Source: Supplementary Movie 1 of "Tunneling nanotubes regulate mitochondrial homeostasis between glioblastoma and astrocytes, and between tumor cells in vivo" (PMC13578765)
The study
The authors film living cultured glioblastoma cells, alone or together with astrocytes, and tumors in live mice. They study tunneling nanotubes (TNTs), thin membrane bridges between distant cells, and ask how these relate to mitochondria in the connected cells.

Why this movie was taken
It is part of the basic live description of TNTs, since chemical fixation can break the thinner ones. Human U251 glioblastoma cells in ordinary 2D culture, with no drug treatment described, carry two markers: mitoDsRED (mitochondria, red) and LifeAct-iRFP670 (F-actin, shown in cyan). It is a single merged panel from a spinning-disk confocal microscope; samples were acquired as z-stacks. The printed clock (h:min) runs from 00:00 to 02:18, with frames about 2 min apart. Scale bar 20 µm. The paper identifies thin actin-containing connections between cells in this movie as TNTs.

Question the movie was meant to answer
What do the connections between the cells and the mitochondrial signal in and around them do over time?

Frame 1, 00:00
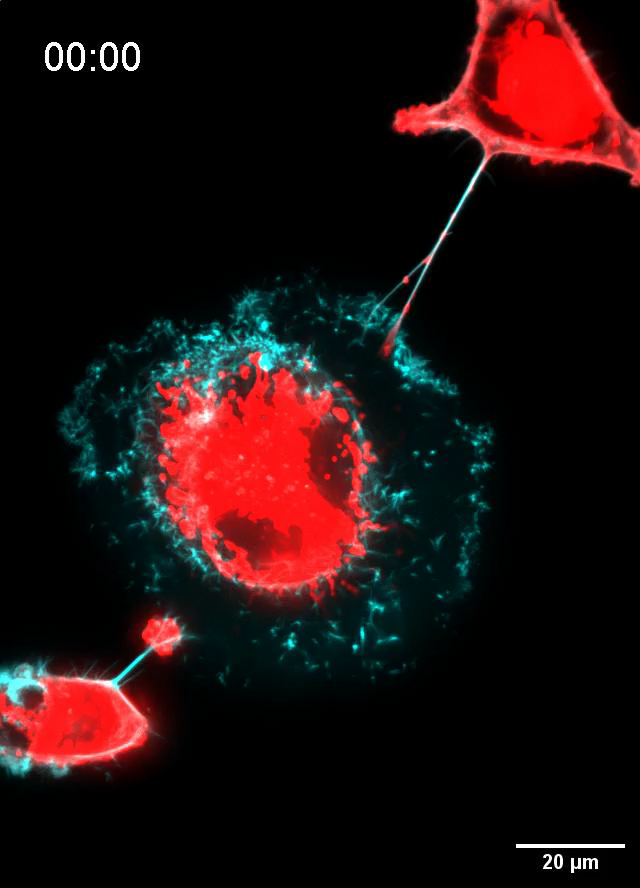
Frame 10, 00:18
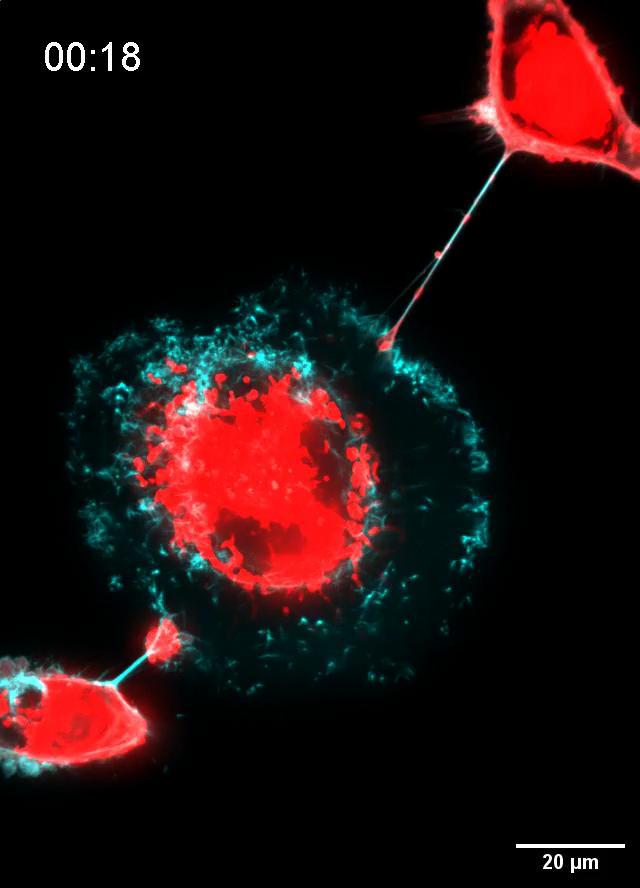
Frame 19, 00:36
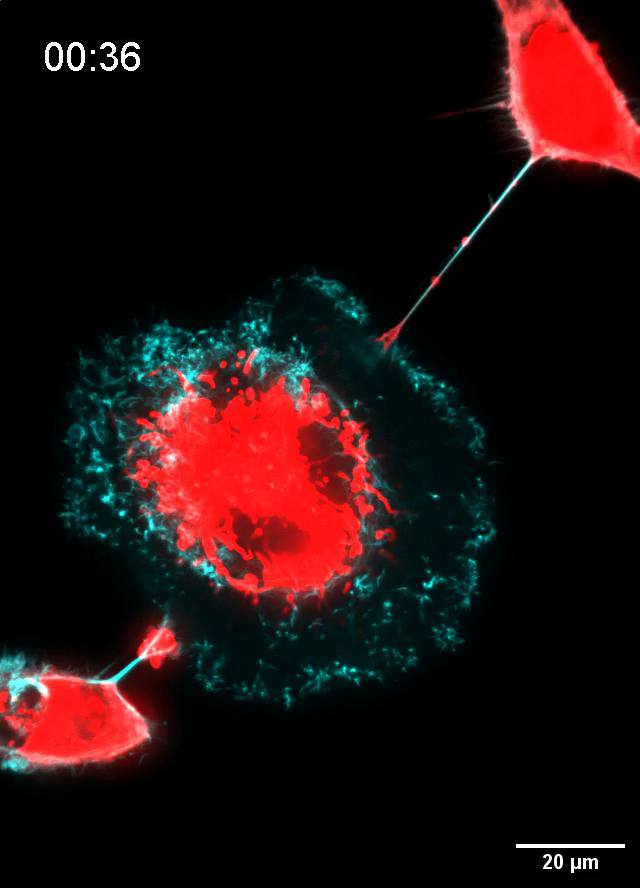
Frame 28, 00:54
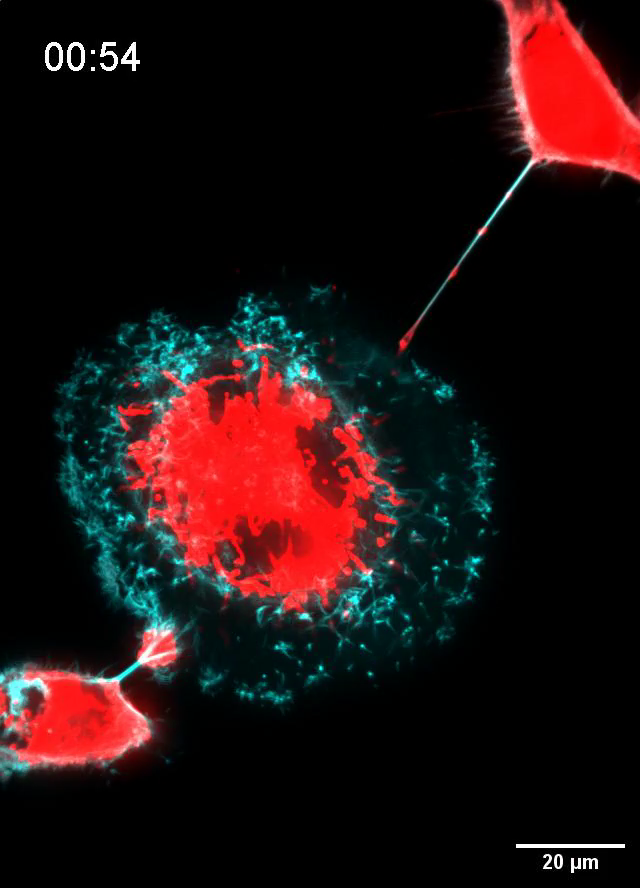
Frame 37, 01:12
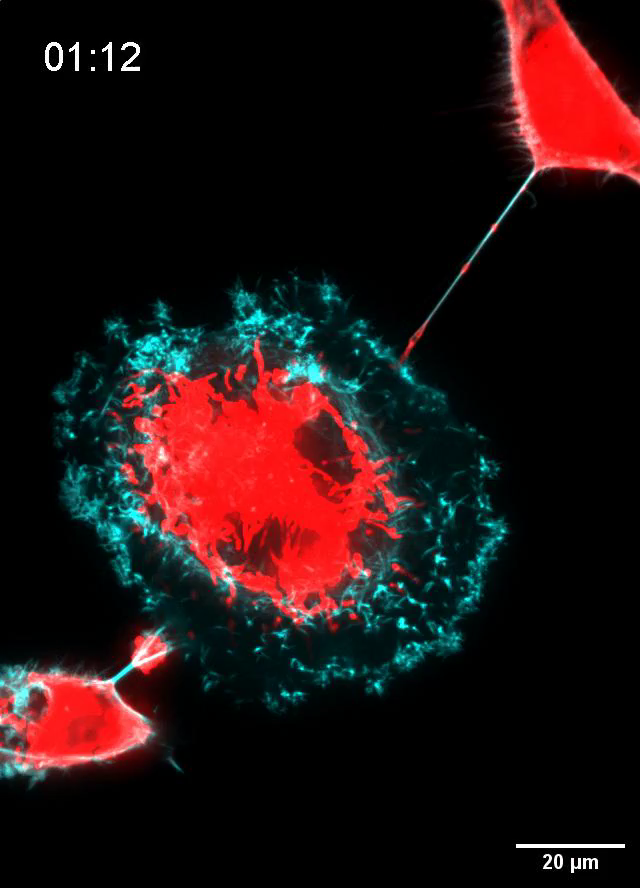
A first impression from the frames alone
Beads and LifeAct texture move together toward the upper cell at about 0.1-0.2 µm/min for over two hours. Seen: several mitoDsRED beads keep nearly constant spacing and gain on the upper cell's corner, also while that corner is still, and LifeAct features move with them. The notes measure 0.1-0.2 µm/min. Known: motor-driven organelle transport is usually far faster and individually variable. Inference: the whole actin core or membrane may flow retrogradely, carrying material like a conveyor. That would be a TNT transport mode distinct from motor runs, and would make bead motion weak evidence for delivery. Progressive rear slowing after about 01:56 suggests the flow can stall locally.

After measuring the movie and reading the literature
One nanotube appears to slide, carrying its beads
In one thin bridge between two cancer cells, four red beads, the fainter red texture between them and one side hair of actin all creep toward the same cell at about 0.1 to 0.2 micrometres a minute, which suggests that the bridge material itself slides and stretches, although what drives it was not tested.

Untested first: nothing in this movie marks actin or membrane for bleaching, and no drug was used, so the cause of the motion cannot be settled. All claims concern one nanotube.

The bridge runs from the corner of the upper cell to a red foot on the central cell. Straightened along its axis, it shows slanted lines running toward the upper cell. All four tracked red swellings move that way at 0.09 to 0.18 µm/min, and at 0.09 to 0.17 along a fixed image axis once the corner has settled. Their speed changes correlate (0.55 to 0.84), but bead speed also correlates with corner movement (0.37 to 0.71), so part of this is the bridge moving as a whole.

Two parts of the first observation fail. Spacing is steady in only one of three gaps; the others widen from 8.3 to 11.7 and from 11.3 to 18.5 µm. The rear swelling is slow throughout, and no general late stall appears. A rigid conveyor is therefore wrong; the shaft stretches if it slides.

Does it slide? Red texture between the swellings moves at 0.14 µm/min at every lag. LifeAct texture is weak, erratic by epoch, and open to colour mixing. One cyan side hair stays at the front swelling for about 32 minutes while both travel over 5 µm, although light from the swelling's edge may enter that measure. At the lower end a swelling is drawn out of the foot, and the shaft dims as thinning would predict, though bleaching was not excluded.

The best reading is bulk sliding with stretching into the upper cell, perhaps by retrograde actin flow; passive reeling of a tensed tether is nearly as good. Motors moving beads along a fixed track fit less well.

Of four other movies, only Movie 2 gives a partial match: LifeAct and a small mitochondrion drift together at about 0.6 to 0.76 µm/min in the rear of the tube. Other estimates there conflict, so whether its faster gondola outruns the actin is undecided. Movie 3 was inconclusive and Movies 6 and 8 could not be tested.

The paper shows this movie as mitochondrial transfer and reads an MSD slope above 1 as active transport. Sliding would give the same slope. No flow is mentioned in the passages read; the figure images and Supplementary Information were unavailable. Nearest known is virus particles riding actin flow on filopodia at a shared speed; retrograde flow in pulled nanotubes is also known. What remains new is one slow, stretching example in an intact cell-to-cell bridge.

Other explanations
1. Passive reeling or viscoelastic stretching under upper-cell tension. For: widening gaps, dimming, tapering foot. Against: the upper corner is nearly still after frame 19 while beads keep entering, so material must be taken up there. About 30%; not separable without bleached marks.
2. Motors moving each bead on a fixed track. Against: comoving red texture and spur, uniform slow speed (about 2.5 nm/s). For: gaps change, so beads do not move identically. About 12%.
3. Membrane or cytosol flow over a fixed actin core. The red texture could be either; only the single spur and weak LifeAct texture speak against it. About 8%.
4. Corner movement or drift: not the sole cause (fixed-axis speeds after frame 19), but contributes, strongly before frame 19.
5. Colour bleed from red into LifeAct: likely contributes to core texture and to the near-axis spur measure; it does not readily explain the thin cyan hair seen in a check.

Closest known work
Nearest, opened: PMC2518865. HPV-16 particles on HeLa filopodia and retraction fibres move at 2.2 µm/min with actin retrograde flow; particles on one protrusion share a speed, EGFP-actin speckles match, blebbistatin inhibits. Same: several cargoes and actin marks moving together on one actin protrusion. Differs: external particles, free protrusion, about 15 times faster, tested by drugs and photoactivation.
PMC10711657 (opened by search words): retrograde flow in optically pulled nanotubes displaces the trapped bead. Same: retrograde actin flow in nanotubes. Differs: no mitochondria train in the passages read.
PMC8960877 and PMC11011538: abstracts only.
Left as new: the same kind of co-motion, slower and with stretching, seen in one intact cell-to-cell TNT with mitochondria-marker swellings; mechanism untested.

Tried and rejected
Core LifeAct texture as stand-alone proof: weak, erratic by epoch. Movie 3: best shifts at 12 min -28, -18, -1 and -3.5 px by epoch and small or positive at 6 min, so no direction; its magenta boundary retreats toward its own cell, which may be retraction or fading. Movie 2: gondola 40.7 to 79.0 µm in 24 min (1.6 µm/min), a small mitochondrion about 0.66, masked LifeAct 0.40-0.61 and 0.73-0.76 in the two rear regions; but side-channel values disagree (0.37, -0.21, 1.4, 1.83) and in the gondola region LifeAct gives 1.16-2.2 with low r, some at the search limit. I therefore withdraw the claim that the gondola outruns the actin around it: by eye it closes on spurs, but stretching could give the same gradient, and automatic spur tracking failed. Also rejected: 'nearly constant spacing' in general, and a stall after 01:56. Checks gave no output; replaced by a check.

